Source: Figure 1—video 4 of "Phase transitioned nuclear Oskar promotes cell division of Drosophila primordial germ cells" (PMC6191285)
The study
The authors examine the physical properties of germ granules, membraneless RNA-protein bodies, in Drosophila embryos and cultured cells, and ask how these relate to germ cell function.

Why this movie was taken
It is a fluorescence loss in photobleaching (FLIP) test in a live early embryo (nuclear cycles 1 to 5) expressing GFP-tagged Vasa, a core germ granule protein. According to the methods, a 3 µm square (region A) in the middle of the germ plasm, at the posterior of the embryo, is bleached continuously with a 488 nm laser for four minutes, with one confocal image per second; the first five images are pre-bleach. Single panel, pseudo-coloured for GFP intensity (colour bar 0 to 65535, from black and blue for low to red and white for high). The clock runs from 0 to 239 s. No scale bar; the bleached square is not marked. A companion control bleaches a spot outside the embryo; no label in the frames tells the two apart, so the identification rests on the caption and file name.

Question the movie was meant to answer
During continuous bleaching of one spot, does Vasa:GFP fluorescence change elsewhere in the germ plasm, and if so, where and how much?

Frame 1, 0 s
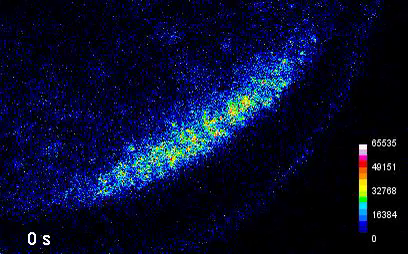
The posterior germ plasm is intact and not yet bleached: maternally supplied Vasa:GFP forms a curved cap along the embryo's posterior cortex and fades toward both ends of the band and into the interior. At nuclear cycles 1 to 5 the embryo is a syncytium whose few nuclei still lie deep inside, so no membranes divide this cytoplasm. From other work, short Oskar builds the germ plasm during oogenesis and recruits Vasa, a DEAD-box RNA helicase, into granules that also hold maternal mRNAs such as *nanos* [PMC8064586]. Pole cells later take up these granules and become the germline.

Brighter clusters within the band are probably granules or groups of them, although noise prevents counting them. The weaker haze between them may include dispersed Vasa as well as unresolved granules. Vasa:GFP is much sparser in the inner cytoplasm, and the faint outer arc beyond a dark gap is probably the eggshell.

FLIP asks whether Vasa is locked in place: mobile molecules would drain through a bleached square and dim the rest of the cap, nearest regions first. Whether this embryo was bleached that way is doubtful, because the companion file captioned as an outside-embryo bleach is the same recording, frame for frame. It is best read as the control, which reports what imaging alone costs the GFP. The tag is Vasa's by caption; Oskar:GFP, used in the neighbouring movies, is not excluded.

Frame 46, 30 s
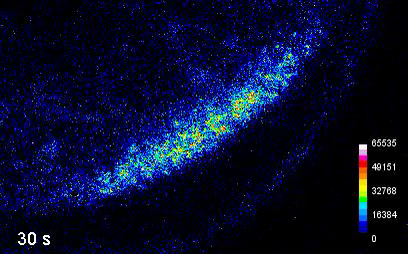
The germ plasm keeps its organisation through the first half minute while the whole cap starts to slide along the cortex, away from its thinner end. The paired clusters just off the middle of the cap have moved by about a quarter of the cap's thickness, and the thinner end much less, while the presumed eggshell barely moves. The cytoplasm is therefore moving inside the shell. The clusters keep their order and do not mix, probably because they are held in a cortically anchored layer.

No dark square has opened. In the companion movies in which germ plasm is visibly bleached, the spot loses about half its signal within a second or two and most of it within ten. Rapid refilling by Vasa is thus an unlikely reason for the missing hole here, and a bleach spot outside the embryo fits better.

Vasa:GFP in the mid-cap clusters is already about 5% lower than at the start, a loss too small to see between single noisy frames. Without a hole to drain into, it is most simply bleaching by the imaging itself.

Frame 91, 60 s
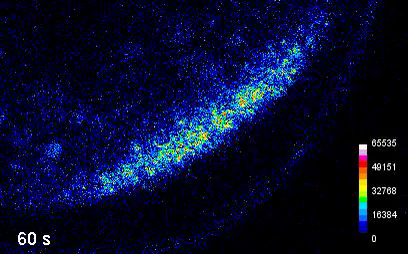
The germ plasm goes on sliding along the cortex as a connected layer: by 60 s the paired clusters have travelled about half the cap's thickness, while those at the thinner end have moved about a quarter as far. The cap between them is therefore about 5% longer than at the start. The pair and the cluster beside it toward mid-cap keep their order, so the granule-rich material deforms with its cortex rather than mixing.

Vasa:GFP in the mid-cap clusters has fallen by roughly 5 to 10%, evenly, with neither a dark square nor a graded loss around mid-cap. In the visibly bleached companions the flanks of the hole are clearly dimmer than the ends by this time. The even fade here fits imaging of an embryo bleached outside, not drainage through a spot.

In the inner cytoplasm near the thinner end, a faint round patch is about a third brighter than at the start. It probably drifted into focus, and could be a small Vasa-containing body or autofluorescent yolk; it is not evidence that Vasa left the cap.

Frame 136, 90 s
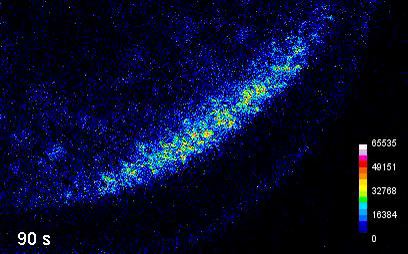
The germ plasm is still being carried along the cortex and stretched. By 90 s the paired clusters have moved about two thirds of the cap's thickness, and the cap is about 7% longer than at 0 s. The clusters keep their order and the spaces between many of them widen slightly together, as in a stretching sheet; no single gap deepens into a bleached hole. A cortical contraction elsewhere could pull the cap this way: in other work, such contractions drive cytoplasmic flow and spread nuclei in cycles 4 to 6 [PMC10645513]. No cortical marker here tests that.

Vasa:GFP in the mid-cap clusters is down by about 10 to 15%, and at the thinner end by about 20%. A drain centred on mid-cap should do the reverse, so this pattern does not report Vasa leaving granules for a bleached square. Imaging bleach probably accounts for the shared part, with the thinner end perhaps also tilting out of focus.

The inner round patch stays bright and shifts slowly toward the cap, less than the clusters do. It is a persistent body rather than material leaving the cap.

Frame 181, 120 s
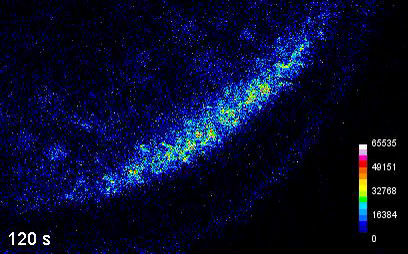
The germ plasm has now slid along the cortex by about four fifths of its own thickness at the paired clusters and is about 8% longer than at the start. The clusters still keep their order, so the layer moves and stretches as one. The slide is slowing: the pair covers less ground between 90 and 120 s than in the previous half minute.

The inner cytoplasm moves too. A round patch near the cap's far end travels with the cap, while the brighter patch and the elongated one near the thinner end move less and in another direction, toward the cortex. The cytoplasm is therefore deforming rather than rotating as a block. This motion carries the granules with it and says nothing about whether single Vasa molecules leave them.

Vasa:GFP in the mid-cap clusters is down by about 15 to 20%, evenly, and at the thinner end by about 30%. With no hole anywhere, the shared fade is what imaging bleach in an outside-bleached control would give. The presumed eggshell has also faded, and it should hold no Vasa to exchange.

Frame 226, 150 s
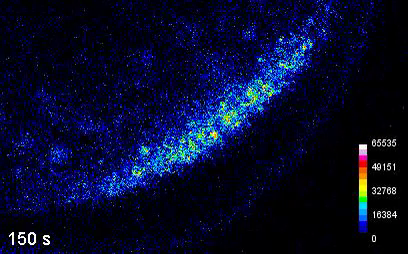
The germ plasm's slide along the cortex is reaching its limit at about 150 s: the paired clusters lie nearly one cap thickness from where they began, and the cap is about 9% longer. Motion along the cortex has almost stopped. The clusters keep their order, and a small cluster on the cap's inner edge, toward the thinner end, neither sinks inward nor merges with the band. Even granule-rich material facing the inner cytoplasm therefore appears tethered.

Vasa:GFP in the mid-cap clusters has fallen by about 20 to 25%, with no dip at any one cluster. The inner-edge cluster has so far kept nearly its starting brightness, while the thinner end beside it is down by 35 to 40%. Such differences between neighbours probably reflect material moving through the focal plane on top of a shared imaging bleach.

Strong bleaching inside the cap would by now have left an obvious hole with dimmer flanks, as the visibly bleached companions show. Its absence, with steady even loss, fits the outside-embryo control. The fade therefore gives no measure of how fast Vasa exchanges.

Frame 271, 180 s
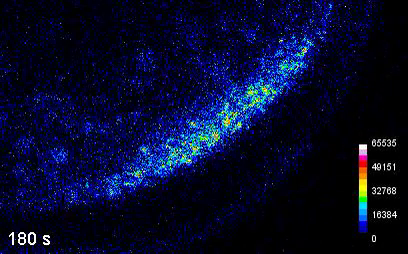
The germ plasm holds its stretched position between 150 and 180 s: the paired clusters move little along the cortex and the cap stays about 9% longer than at the start. The pair, the small inner-edge cluster and its neighbour toward the thinner end keep their order, so the pause leaves the granule layer intact.

The thinner end offers an internal comparison because it lies far from mid-cap. Vasa:GFP there is down by about 40 to 45%, against about 25% in the mid-cap clusters, so the contrast between them has grown. If Vasa were draining through a square in mid-cap, mid-cap should have faded more. The opposite pattern argues against a central drain and fits shared imaging bleach plus an end that is leaving focus or was sparsest to begin with.

The inner round patch has begun to dim after its earlier brightening, also as if the focal plane were passing through it. It remains separate from the cap.

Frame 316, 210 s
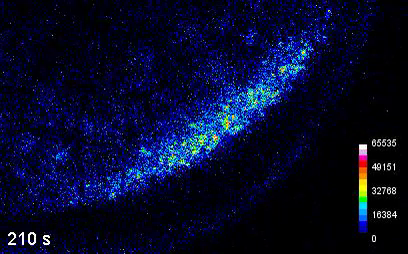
The germ plasm begins to ease back: by 210 s the paired clusters have returned a little along the cortex and the cap's extra length has slipped from about 9% to 8%. This reversal suggests an elastic or contractile deformation rather than one-way flow, possibly a cortical contraction relaxing, though no cortical marker confirms it. The clusters keep their order throughout.

Vasa:GFP in the mid-cap clusters is now about 27% below the start and still even along mid-cap, with no hole. The member of the pair farther from the thinner end looks weak at 210 s, but its dip lies within frame-to-frame noise on this slow shared decline. The small inner-edge cluster, which had kept its brightness longest, has now faded by about a fifth.

In other work, long Oskar helps anchor germ plasm to the oocyte cortex through actin [PMC8064586], and centrosome entry releases it around cycle 9 [PMC12352277]. Anchoring probably explains why clusters ride with the cortex; it does not restrict single Vasa molecules from exchanging.

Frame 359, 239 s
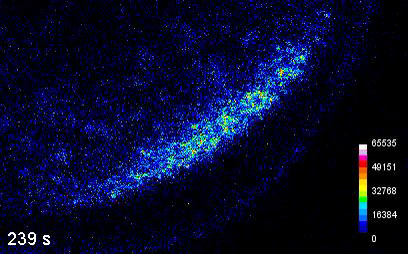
The germ plasm ends the four minutes as the same anchored cap, part-way back from its slide: the paired clusters still lie about two thirds of a cap thickness from their start, and the cap remains about 7% longer. The clusters keep their order to the end.

Vasa:GFP has declined steadily, by nearly 30% in the mid-cap clusters and by about half at the thinner end. The small inner-edge cluster has continued to weaken over the last half minute, so its fading is a lasting change rather than a one-frame flicker. The inner round patch is back near its starting brightness, which again points to material moving through the focal plane.

No hole or mid-cap gradient has formed. In the companions with a visible hole, the spot is almost empty by now and its flanks have lost about half or more of their signal, with less loss toward the ends. This embryo therefore behaves as the outside-embryo control: stable granule clusters, fading mainly from imaging. It does not show how long individual Vasa molecules stay in them.

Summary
Germ plasm is a cortical store of maternal RNA and protein granules, later inherited by pole cells. Oskar builds it and anchors it at the posterior, with Vasa as a core component (known from other work [PMC8064586]). FLIP asks whether Vasa leaves its granules and exchanges through the surrounding cytoplasm.

This recording is best read as the outside-embryo control. It is identical, frame for frame, to the companion file captioned that way, and no bleached square ever opens. Two companions with bleaching inside the germ plasm show a hole within seconds.

The cap stays coherent from 0 to 239 s, and its clusters keep their order. It slides along the cortex by nearly its own thickness, stretches by about 9% by 150 s and then partly relaxes, while the presumed eggshell barely moves. Vasa:GFP fades steadily, by about a quarter over the cap as a whole.

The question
This movie does not show what continuous bleaching inside the germ plasm does; it shows the loss without it. The mid-cap clusters lose about 5% by 30 s, 15 to 20% by 120 s and nearly 30% by 239 s, evenly. The thinner end loses about half, the reverse of a drain centred on mid-cap. Imaging bleach probably explains the shared part, since the presumed eggshell fades by about a quarter too.

The companion file listed as the Vasa control instead has a hole in the germ plasm, so the two files may have been exchanged. There, the square falls to about a quarter of its signal within ten seconds. By four minutes the flanks keep about 35 to 55% and most regions farther out about 60 to 95%. That graded loss would fit exchange of part of the protein with the spot. It cannot be assigned to Vasa with certainty, because the same control footage is also filed after the Oskar:GFP movie. Imaging settings may differ too, so this fade should not simply be subtracted.

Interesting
1. The cap slides and stretches, then starts back. Nearby inner patches move with it, while those near the thinner end move less and in another direction, so this is deformation rather than stage drift. It could be cortical contraction and relaxation linked to the nuclear cycle; in other work cortical contractions drive flow in cycles 4 to 6 [PMC10645513]. Confidence in the motion is high, in its cause low. Labelled myosin and nuclei imaged in 3D would test it.

2. The clearest round patch in the inner cytoplasm brightens by about 40% and returns to its starting level by about 220 s, while the cap fades. It could be yolk autofluorescence or a Vasa-containing body moving through focus. Embryos without GFP and spectral imaging would separate these.

3. The thinner end fades about twice as much as mid-cap. Tilt out of focus is the simplest explanation given the cap's movement; a larger loosely bound pool there is possible. Z-stacks with a second, unbleached granule marker, plus FRAP at both places, would distinguish them.

